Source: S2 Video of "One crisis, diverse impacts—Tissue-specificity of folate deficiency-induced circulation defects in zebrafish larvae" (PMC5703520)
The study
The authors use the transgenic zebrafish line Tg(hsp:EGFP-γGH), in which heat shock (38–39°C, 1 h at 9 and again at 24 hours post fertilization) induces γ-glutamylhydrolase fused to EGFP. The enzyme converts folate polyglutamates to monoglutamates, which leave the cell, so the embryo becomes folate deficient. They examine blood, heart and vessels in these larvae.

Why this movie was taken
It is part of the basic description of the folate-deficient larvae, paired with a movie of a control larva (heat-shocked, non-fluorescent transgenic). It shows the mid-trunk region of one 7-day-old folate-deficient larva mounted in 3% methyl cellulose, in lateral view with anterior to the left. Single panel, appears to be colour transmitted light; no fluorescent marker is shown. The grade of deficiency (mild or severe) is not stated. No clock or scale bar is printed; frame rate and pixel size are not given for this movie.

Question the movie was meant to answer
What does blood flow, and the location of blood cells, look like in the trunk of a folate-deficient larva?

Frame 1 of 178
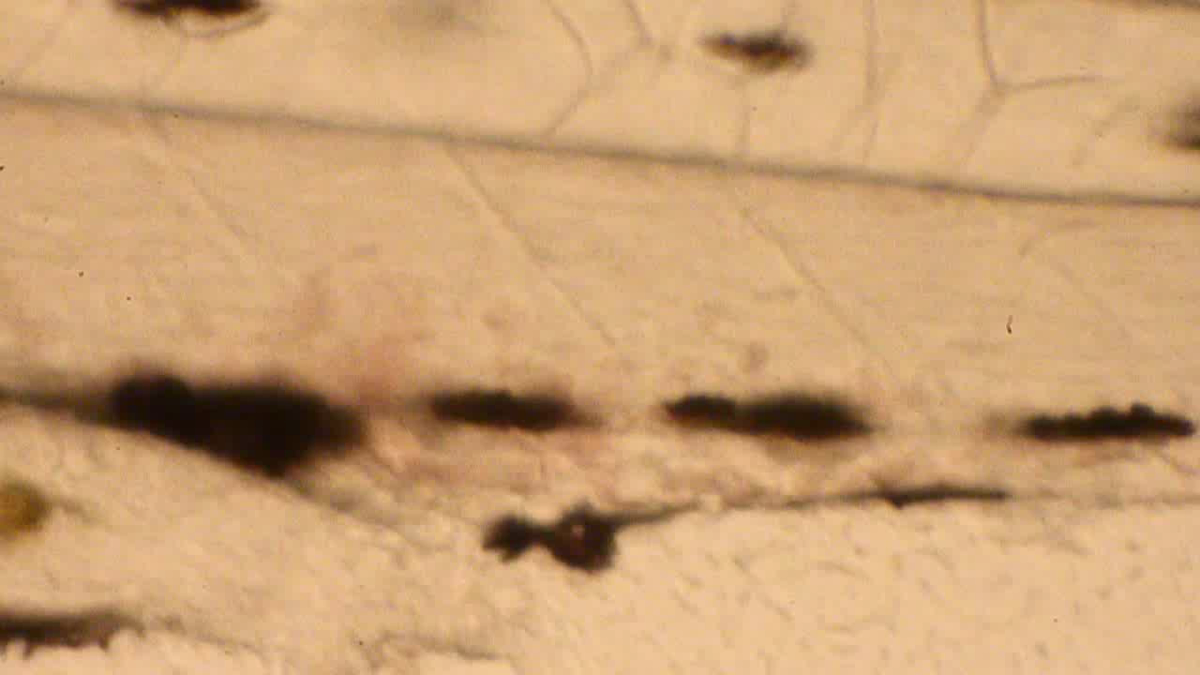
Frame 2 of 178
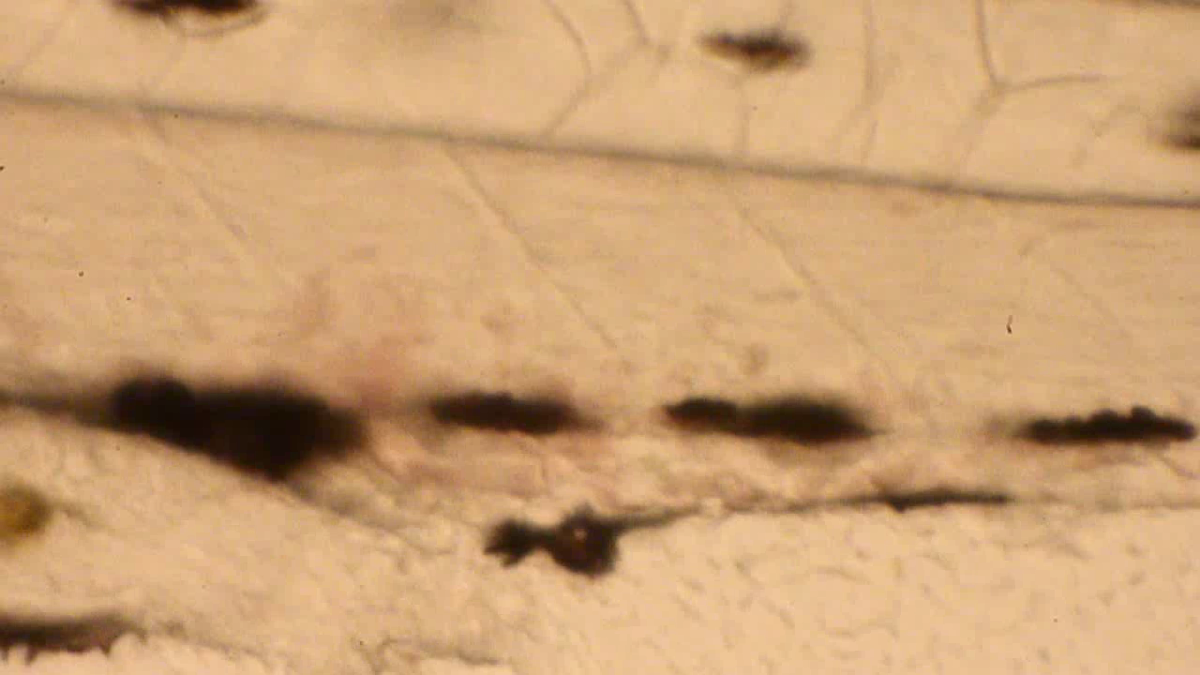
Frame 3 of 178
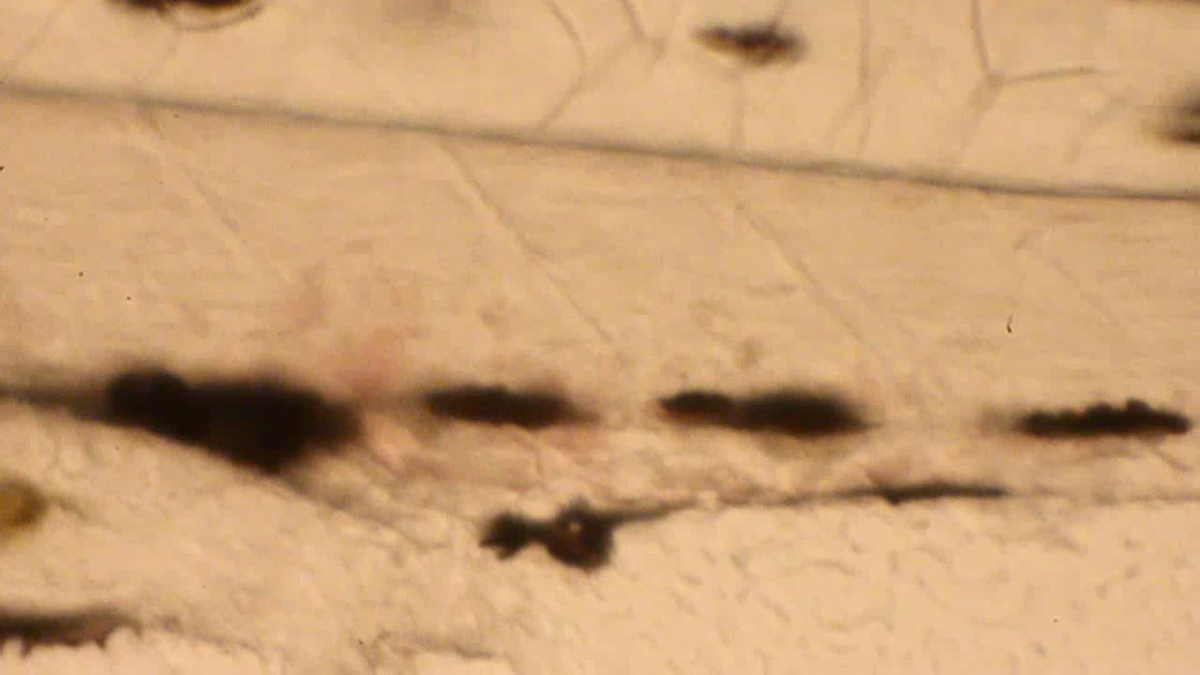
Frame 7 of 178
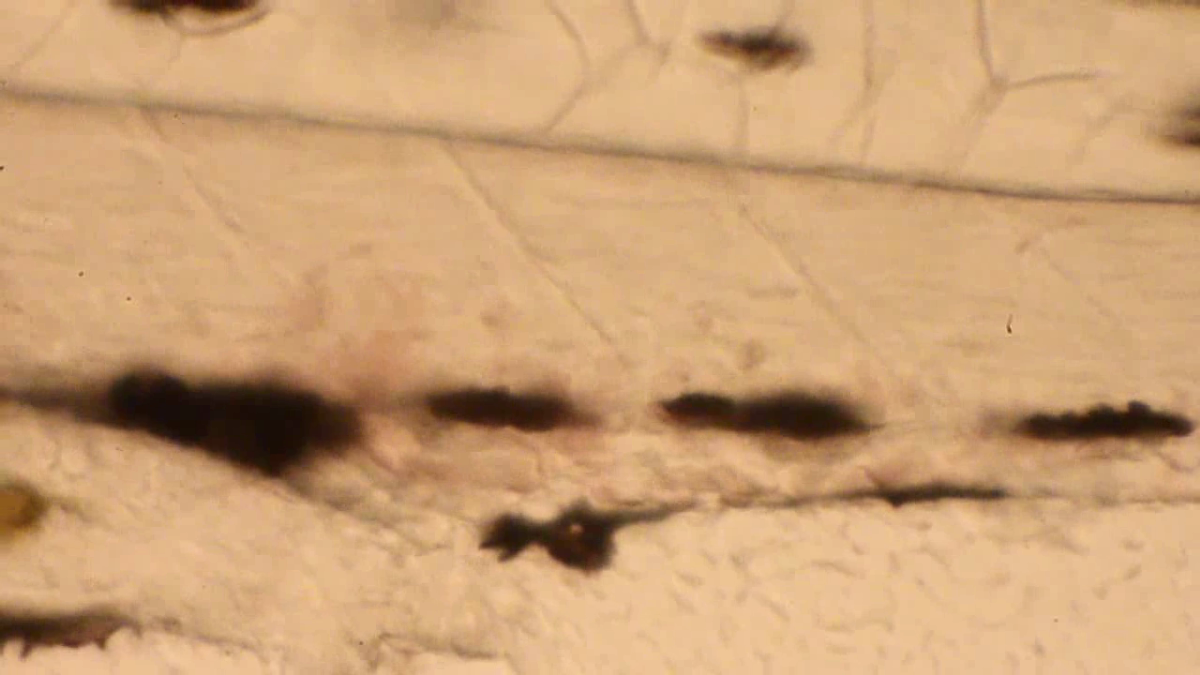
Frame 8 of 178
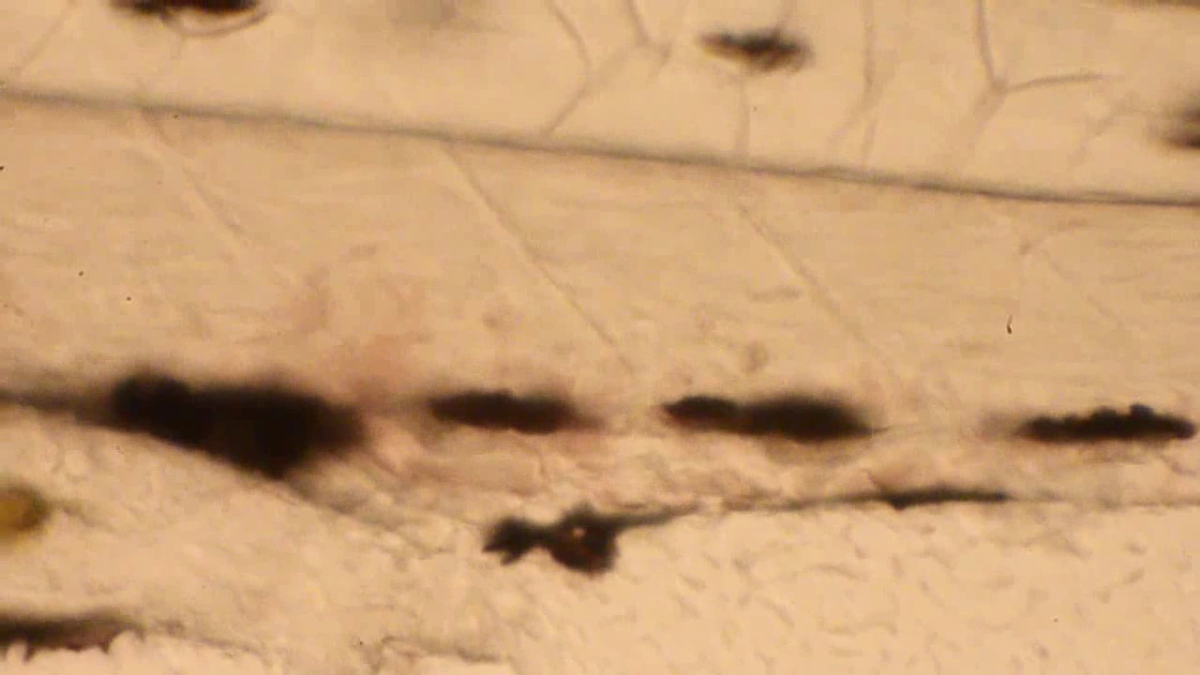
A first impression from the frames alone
Circulation is complete but both sparse and slow, so scarce red cells alone may not explain it. Frame-by-frame notes record single red cells going tailward in the aorta at about half a cell length per frame, about half a dozen in view, and venous cells moving headward several times more slowly. In the paired control, cells are packed and about five times faster in the aorta, if frame rate and magnification match. Established knowledge: fewer red cells lower blood viscosity, which by itself should not slow flow. Inference: a weak pump, low blood volume or high vascular resistance adds to any shortage of red cells.

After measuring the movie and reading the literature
Slow trunk blood in one folate-deficient zebrafish larva
In the one folate-deficient larva filmed, blood cells run singly down the aorta and back by the vein, several times more slowly per film frame than in the one control larva, a slowing the paper itself reports and that the films cannot trace to heart, blood, vessels or even entirely rule out as a recording difference.

What cannot be settled comes first. There is one folate-deficient and one control larva, trunk frame rates are not given, and no movie shows heart and trunk together. Cause is therefore untested.

In a zebrafish larva the dorsal aorta carries blood tailward beneath the notochord, branches cross the trunk, and the axial vein returns it. The first reader saw all of this running in a deficient larva, thinly and slowly. For that larva the pixels agree.

The aorta lies along the dark line that crosses the upper part of the frame. Cells stream tailward there as unbroken tracks, at 14-18 px per frame, about half of their 31-px apparent length, with a median of eight in view. The vein returns cells headward at 6 px per frame anteriorly and 2.25 posteriorly. Of four branches with a clear direction, one carries cells dorsally and three drain to the vein.

In the control, venous flow is 39 and 21 px per frame, and the aorta gives a weak tailward peak at 58-84. The deficient larva is thus four to five times slower in the aorta and six to nine in the vein, per frame. One control branch, however, runs at only 4 px per frame, as slow as the deficient ones. 'Sparse' relative to control remains unproven: passing cells are fewer, but once divided by speed the density is no lower, and the control count is a floor.

Shared dust and keyframe interval show the same camera, not the same frame rate. Ratios that differ between vessels argue against a clock difference as the whole cause; weak rhythms in the two files point the other way and were not tested against a null.

The paper reports the slowing directly and cites these movies (stills in Fig 2G/H). It also reports about 35% fewer erythrocytes and weaker hearts, and argues against a vessel-development defect. The inference that a weak pump joins a red-cell shortage is therefore close to what is in print. The paper lacks, in what I read, a velocity measurement and the viscosity argument. Beta-lapachone embryos, with few red cells and weak hearts, also have reduced caudal-artery flow.

A mismatch counts against the heart explanation. Output fell 11% at 3 dpf and less in a repeat series, too little for a several-fold slowing at 7 dpf, and the two heart movies show no slow beat. Later heart failure, a severe individual, diverted blood or frame rate could fill the gap. A calibrated recording of heart and trunk in the same graded larvae would decide. The slow flow is ordinary for this model and already in print.

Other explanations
1. Different frame rates in S1 and S2 (about 25% as main cause; may contribute more often). For: Methods state 60 frames/s only for heart movies; the deficient aorta has a weak 22-frame modulation, near the 22-23-frame heartbeat of S3/S4, whereas a very weak 7-8-frame peak in the control vein would, if real, mean a slower control recording. Neither was tested against a null. Against: same keyframe interval, near-equal frame counts and same dust marks, which show same camera but not same rate; a pure clock change would scale all vessels alike, while ratios differ. A 2-2.5-fold difference would still leave some slowing. Not excluded.
2. Blood diverted from the trunk, raised resistance or low blood volume (about 15%). For: normal trunk velocity falls steeply from 3 to 6 dpf, attributed to redistribution (PMC9251365); the paper marks ectopic blood cells. Against: the paper reports normal vessel marker patterns, which do not measure resistance.
3. Scarce red cells alone (about 5%). Lower viscosity should not itself slow flow at fixed driving pressure (established knowledge). Not tested here.
4. State of the one mounted larva (compression, dying): about 5%, not excluded.

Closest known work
Nearest, opened: PMC5703520, the source itself, with the same larvae, the same claim of slow flow, fewer red cells and weaker hearts. Left as new: only the per-frame speeds in one larva per group.
PMC3197495 (opened): beta-lapachone embryos with few circulating erythrocytes, reduced fractional shortening and lower calculated caudal-artery flow; different cause and stage (30-52 hpf).
PMC9251365 (opened): normal 2-6 dpf trunk velocities and the direction convention used here; no deficiency.
PMC3410756, PMC8773176 (opened by keyword): folate disruption in zebrafish, the latter with heart defects; no trunk velocity in the passages returned.
PMC2719798 (abstract only): anemic zebrafish with enlarged hearts.

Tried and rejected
I first took the anterior band at y 325-385 for the first reader's aorta. It runs headward, and I briefly concluded that no tailward flow existed. That was my error: those searches omitted the dark line at y 100-205 or capped speed at 14 px/frame; a check found clear tailward flow there. Planted-cell tests of a check apply only to the rows then searched and overestimate sensitivity, being planted after compression. In a check planted trains at 60-150 px/frame in the deficient aorta scored only -0.10 to 0.13, so a minor fast stream there could be missed. Trunk pulsation as a clock: the deficient vein gave only keyframe harmonics (12, 6, 4 frames); other rhythms are too weak to fix frame rate. The automatic control 'best offset' in a check chose a static row; its velocities and cell counts are discarded and only the offset scan is used. Density relative to control: not measurable.

